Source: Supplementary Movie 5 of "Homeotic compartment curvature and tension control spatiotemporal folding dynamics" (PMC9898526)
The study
The authors film the dorsal epithelium between head and thorax in living Drosophila pupae, where the adult neck will form, and test how tissue mechanics and tissue geometry relate to its shape changes.

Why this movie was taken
It compares three pupae, stacked and labelled: control with coverslip flattening (top), ablated with coverslip flattening (middle), ablated without coverslip flattening (bottom). In ablated pupae a UV laser cut through the whole tissue thickness on the left and right (red dashed boxes), separating the medial neck region from the lateral regions; cuts were repeated every 3 h. Gray is Ecad::3xGFP, marking adherens junctions. Views are transverse: medial-lateral axis horizontal, apical side up. The printed clock, in hours after pupa formation (hAPF), starts at 15:40. Coloured lines in the last frame are the authors' tracings of the apical front at 16, 18, 20, 22 and 24 hAPF. The scale bar's length is not given for the movie.

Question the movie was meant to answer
How do the position and shape of the neck tissue change over time, if at all, and do the three conditions differ?

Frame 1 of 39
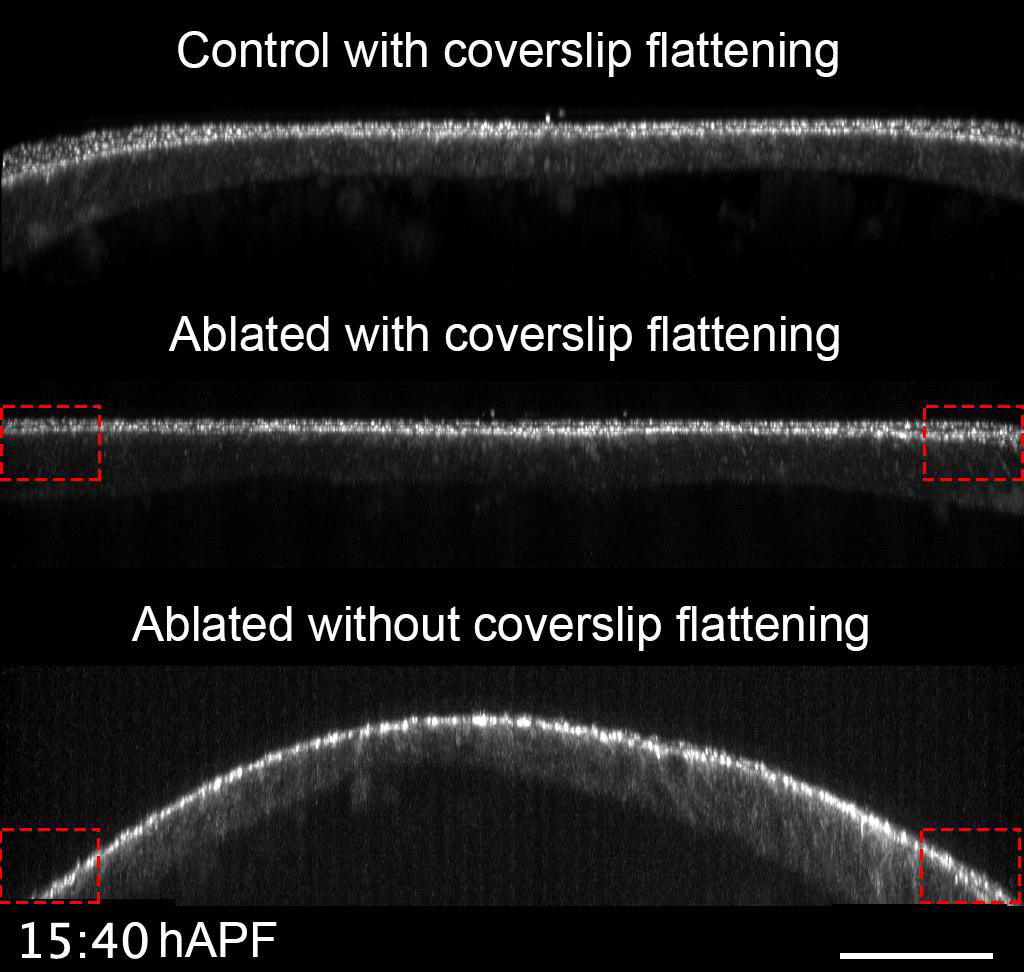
The neck epithelium is a single sheet of cells stretched across the pupa's back between head and thorax. E-cadherin couples neighbouring cells at their apical adherens junctions, where actomyosin pulls, so each cell's contraction is passed along the sheet. Here Ecad::3xGFP marks that belt as a bright apical line. The dimmer layer beneath is probably the cells' basolateral bodies, and the dark space below it the body interior.

In a curved sheet, tension along the medial-lateral axis should also produce an inward force, as a stretched band presses on a ball, and this force grows with tension and curvature. The coverslip removes curvature medially; the lateral cuts separate the medial tissue from its curved flanks. They need not slacken it: the authors report that medial-lateral tension stays high in the medial part of severed, flattened tissue. Repeating the cuts presumably counters wound healing.

At 15:40 hAPF the neck is still at the surface in all three pupae, with no fold. The apical front is nearly straight under the coverslip, dipping only at the control's sides, but forms a smooth dome in the unflattened pupa, so that tissue keeps its native arch. Junctional signal still runs through the boxed regions without an obvious gap, so this frame shows no evident effect of the cuts and serves as the starting geometry.

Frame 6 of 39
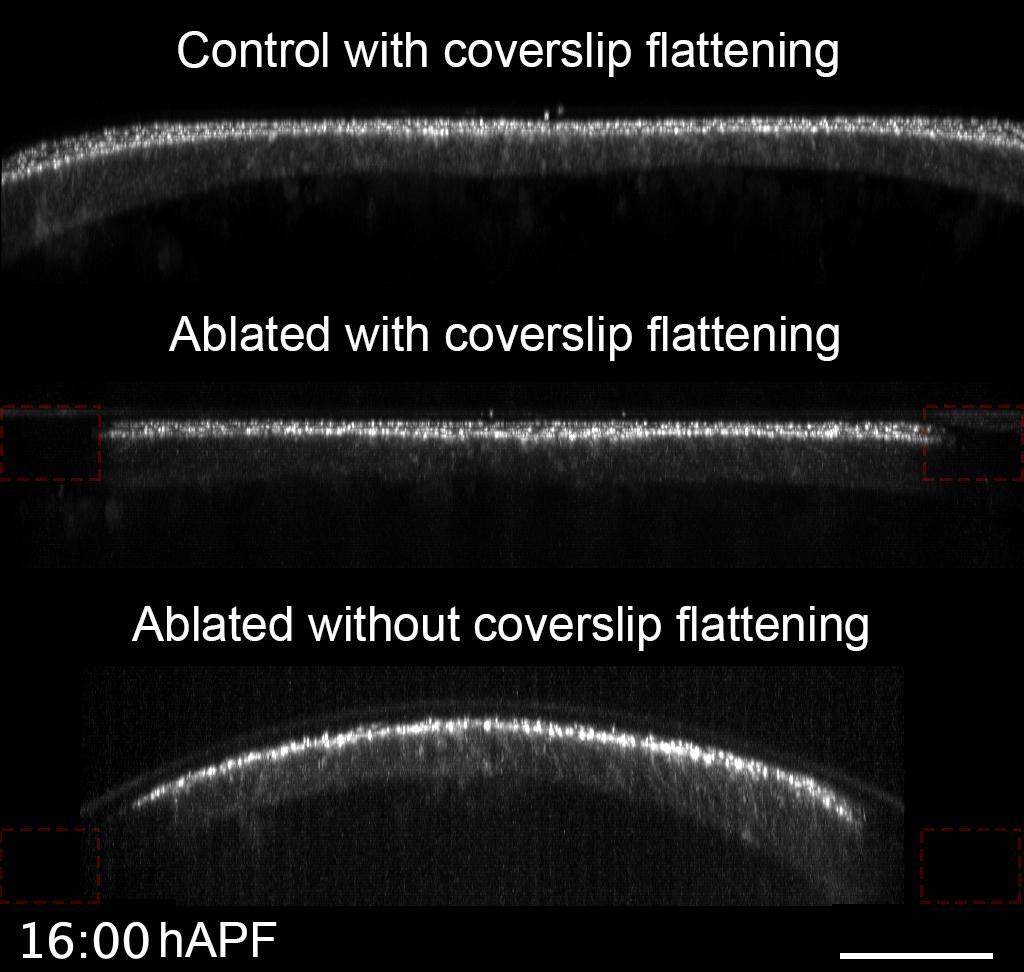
The lateral cuts have now isolated the medial neck in both ablated pupae, so its cells can no longer pull on, or be held by, their flanks through adherens junctions. In the flattened pupa, the E-cadherin belt and cell bodies stop near the inner edges of the boxes. In the unflattened pupa, the belt also has free ends, inside a now narrower imaged field that excludes the boxes. The first frame was therefore the intact, pre-cut state.

A faint line, probably cuticle, remains above the tissue and past its ends. In the unflattened pupa, a clear gap separates it from the apical front, consistent with cells detaching and retracting after release of tension. Elastic recoil cannot be separated from tissue destroyed by the laser, and this arch now looks shallower, though changed framing or position could contribute.

The medial sheet stays near the surface without folding in all three pupae, and the control barely changes. Cutting has altered the boundary conditions before any obvious deep inward movement.

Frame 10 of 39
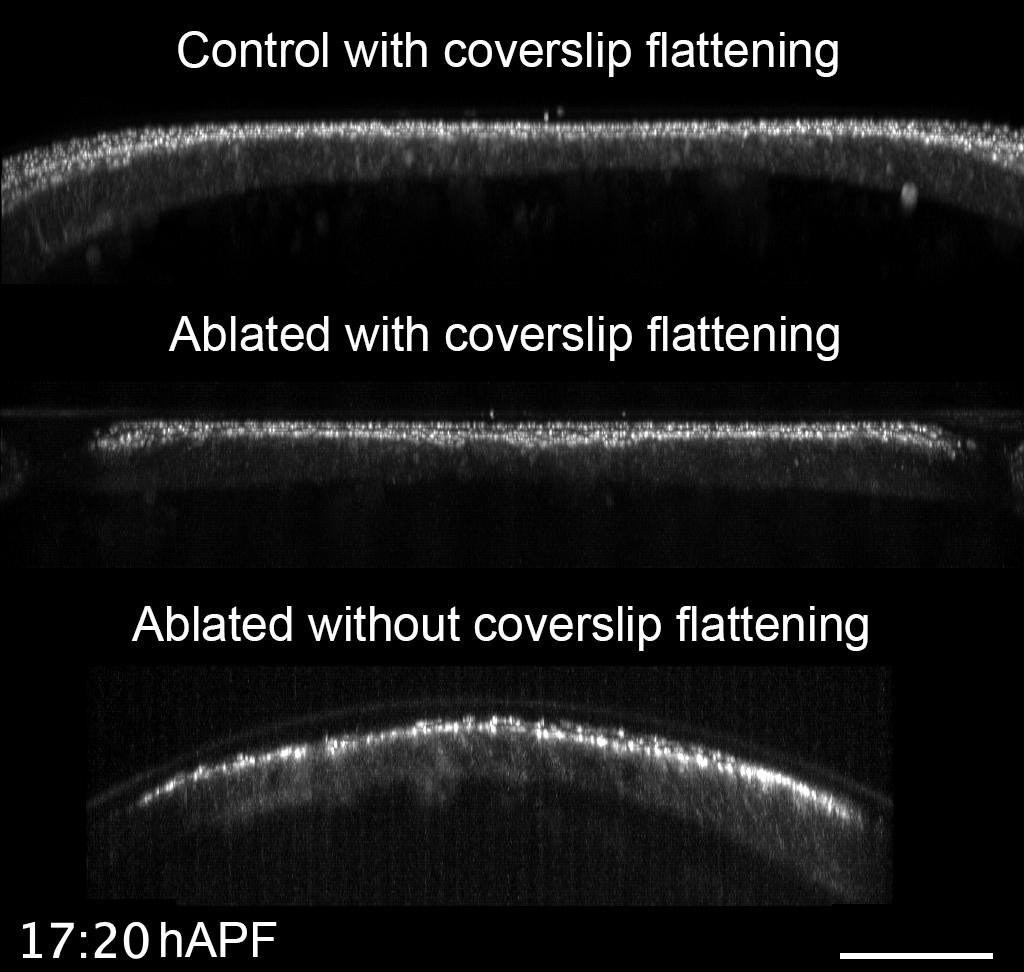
The intact neck is beginning to sink, first at its curved flanks. In the control, the junctional belt and cell bodies slope further inward on both sides, while the flattened medial cells stay against the surface. This fits the idea that medial-lateral tension gains an inward component only where the sheet curves, but tension is not measured here. The small bright bodies in the cavity are probably hemocytes.

Neither isolated medial piece shows comparable sinking. In the flattened ablated pupa, the cut edges extend slightly outward and curl inward, while lateral tissue appears at the far margins. The wounds are probably starting to close, which would re-establish anchorage and explains the need for repeated cuts. The unflattened piece keeps its crest height. That does not count against curvature as a driver, because in the paper's companion movie the crest of an intact unflattened pupa is also still in place at this age; the inward force may simply be small this early.

Junctions in both ablated pieces now lie at slightly different depths near the middle, perhaps early unevenness along the head-thorax axis if this view combines several planes.

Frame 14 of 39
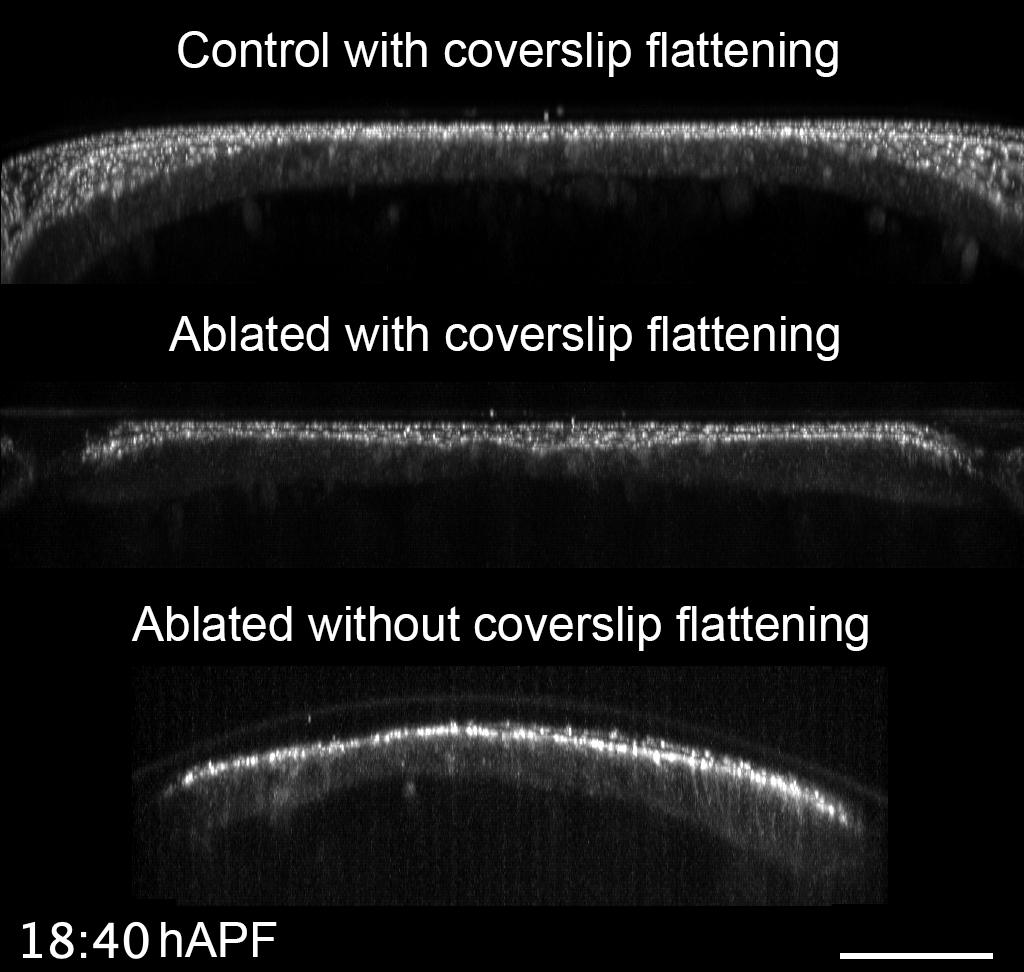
The intact neck is now folding in earnest at its flanks. In the control, the lateral junctions no longer form one sloping band: some stay at the surface while others sink much deeper, opening a wedge whose tip advances toward the midline. The view therefore very probably combines planes along the head-thorax axis, with the deepest junctions marking the neck front, those at the surface its head and thorax neighbours, and those between the fold's walls. The basal side descends too, so whole cells move inward rather than just their apices. The flattened middle still barely sinks, as expected if curvature turns tension into inward force.

The flattened isolated piece forms only a shallow double layer of junctions, slightly deeper near its centre. Its edges bend down, with a few junctions approaching the lateral tissue, probably wound closure. The unflattened piece remains arched as a nearly single layer, but its crest has begun to sink slightly, a little more than the control's flattened midline, and it stands further from the cuticle. The control's flanks sink far more, but they are steeply curved and lie outside the piece, so they do not test what isolation does; crest against crest, the arched tissue is moving first.

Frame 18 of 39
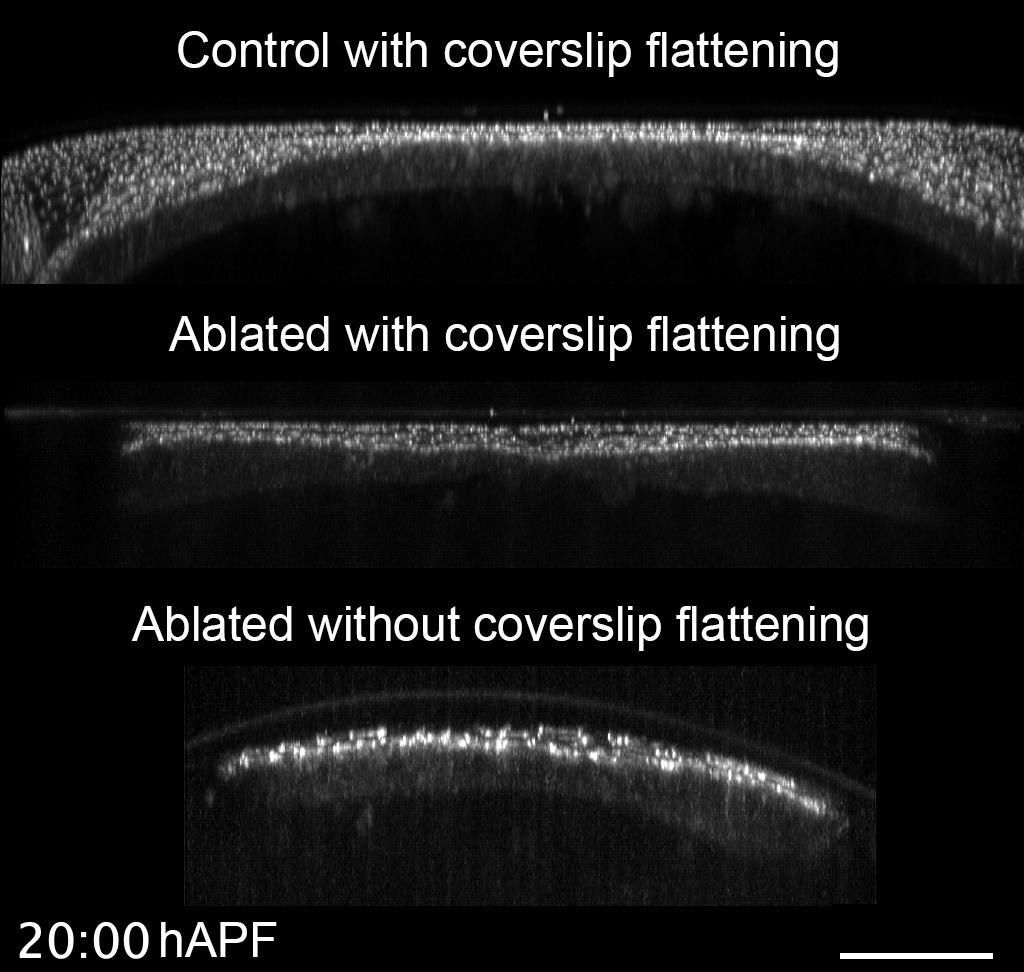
The intact neck's fold deepens and spreads toward the midline. In the control, the deepest junctions now trace an arch beneath junctions that stay at the surface, and the basal side sinks with them. Sinking flanks probably curve the flat tissue beside them, letting tension pull the next cells inward, so the fold would spread from the sides. A later intrinsic start at the midline could look similar.

The flattened ablated piece is cut free again: its edges stay bent toward the lateral tissue until 19:40, then at 20:00 the margins and nearby lateral tissue are abruptly gone, about four hours after the first cut. Its junctions sit only slightly deeper afterwards, so little inward movement was being held in place by the healing edges.

The unflattened piece shortens by about a tenth between 18:40 and 19:00, probably its own recut, and keeps sinking at the crest by several times as much as the control's still flat midline. It also separates into two closely spaced layers from 19:00, suggesting that the neck front moves in slightly ahead of its neighbours. Arched tissue thus sinks without its flanks, as expected if curvature and remaining tension suffice to push it inward.

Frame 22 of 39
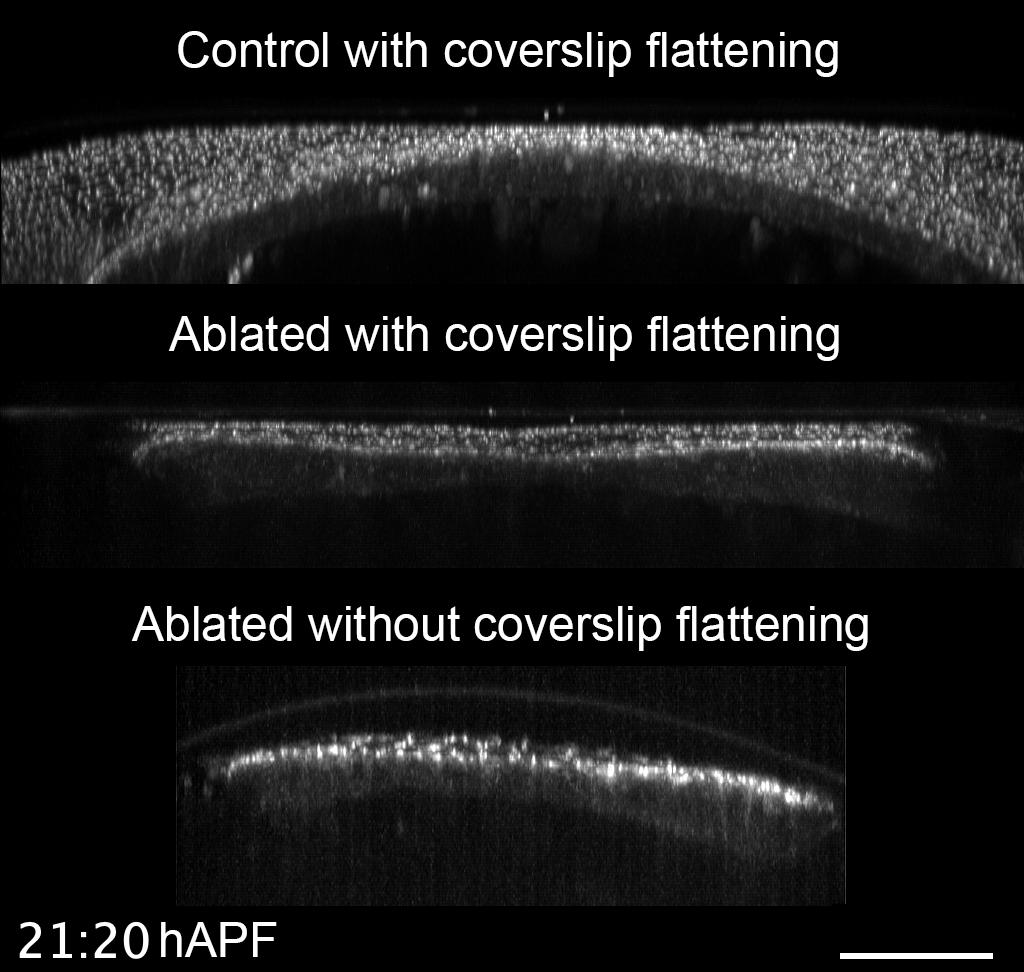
The intact neck's fold front has almost reached the midline, turning the coverslip-flattened tissue back into an arch. In the control, the deepest junctions now slope inward from close to the midline, the flat stretch between the flanks is much shorter, and the cells at the crest have begun to sink slightly. Flank-first progression over several hours fits curvature spreading inward and letting tension act on each newly curved part, and makes an independent midline start less likely. The basal surface descends too, with probable hemocytes close beneath it.

The flattened isolated piece takes the opposite shape: its deep junctions sag mildly at the centre and rise toward the sides before the cut edges curl basally, more tightly on one side. Curling probably reflects unbalanced apical and basal tension at free edges or early wound repair. The unflattened piece now sinks at its crest about twice as fast as the control's midline. Its deep junctions pull further from those at the surface, so this is inward folding and not only a shift of the whole sheet, and their arch is flattening quickly. With no flanks to keep it arched, the piece probably spends its curvature as it sinks.

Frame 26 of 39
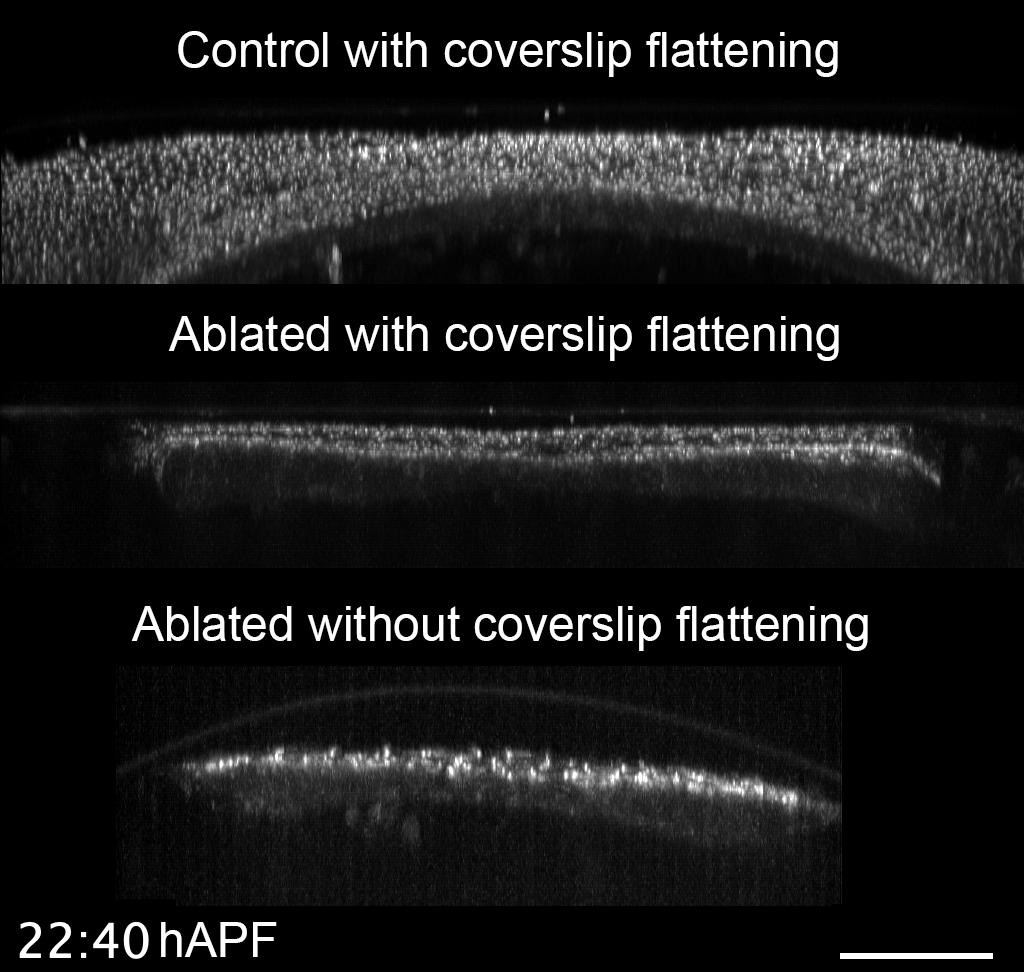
The intact neck is now folding across its whole width, as the midline joins the inward movement. In the control, the deepest junctions at the crest sink steadily away from those still at the surface, now roughly as fast as the flanks, so the arched front moves inward as a unit with the basal surface following. This is what a curved band under tension should do once no flat stretch remains: the midline stayed near the surface for hours, then sank soon after the flanks had curved it. A late rise in local force at the midline is still possible. Between 22:20 and 22:40 the control's surface junctions also drop a little across the whole width while marks on the overlying cuticle stay put, probably the epithelium coming away from it.

The flattened isolated piece stays shallow. Its central sag evens out as the deep junctions toward the sides drop slightly, and its edges reach further outward and down, probably renewed wound closure. The unflattened crest keeps sinking, but the control's crest now outpaces it more than twofold. Its two layers stand furthest apart around 22:20 and then close up, and the deep front has become almost straight across the middle. Loss of curvature would explain why it slows while the intact, still arched front speeds up.

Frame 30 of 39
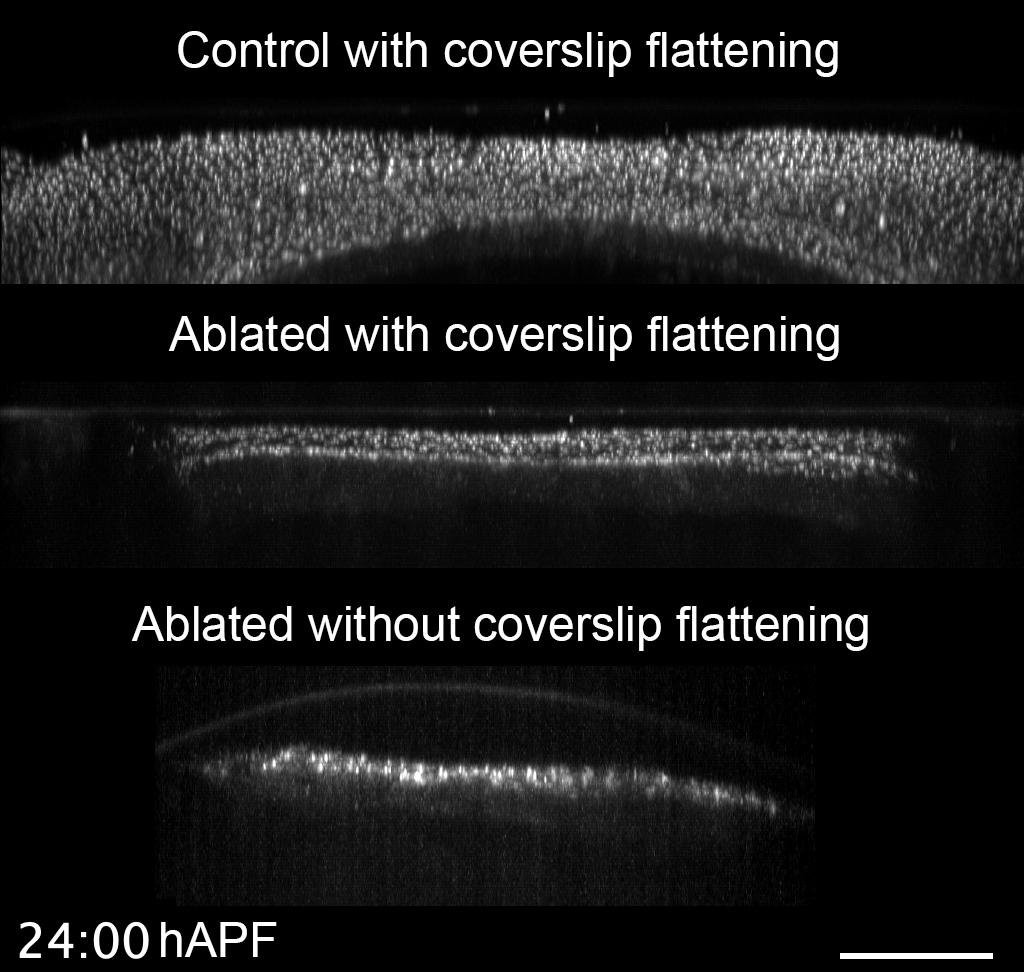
The intact neck is still folding inward as one arch, and its surface begins to dip at the midline. In the control, the deepest junctions at the crest sink further along with those down the flanks. From about 23:20 the uppermost junctions near the midline, until now level with those beside them, sag in a shallow dip. These are probably head or thorax cells. They could be pulled through adherens junctions toward the deepening furrow, but an intact unflattened pupa in the companion movie folds deeply without such a dip, so local loss of contact with the cuticle is as likely.

The flattened isolated piece keeps its shallow double layer. Its extended, curled edges disappear between 23:40 and 24:00, consistent with another cut, and its central depth hardly changes.

The unflattened piece still moves inward at its centre, but by much less than the control crest. Its surface junctions now sink more than the deep ones, so the two layers merge into one nearly straight band. The remaining movement therefore looks like the whole sheet drawing away from the cuticle more than a deepening furrow.

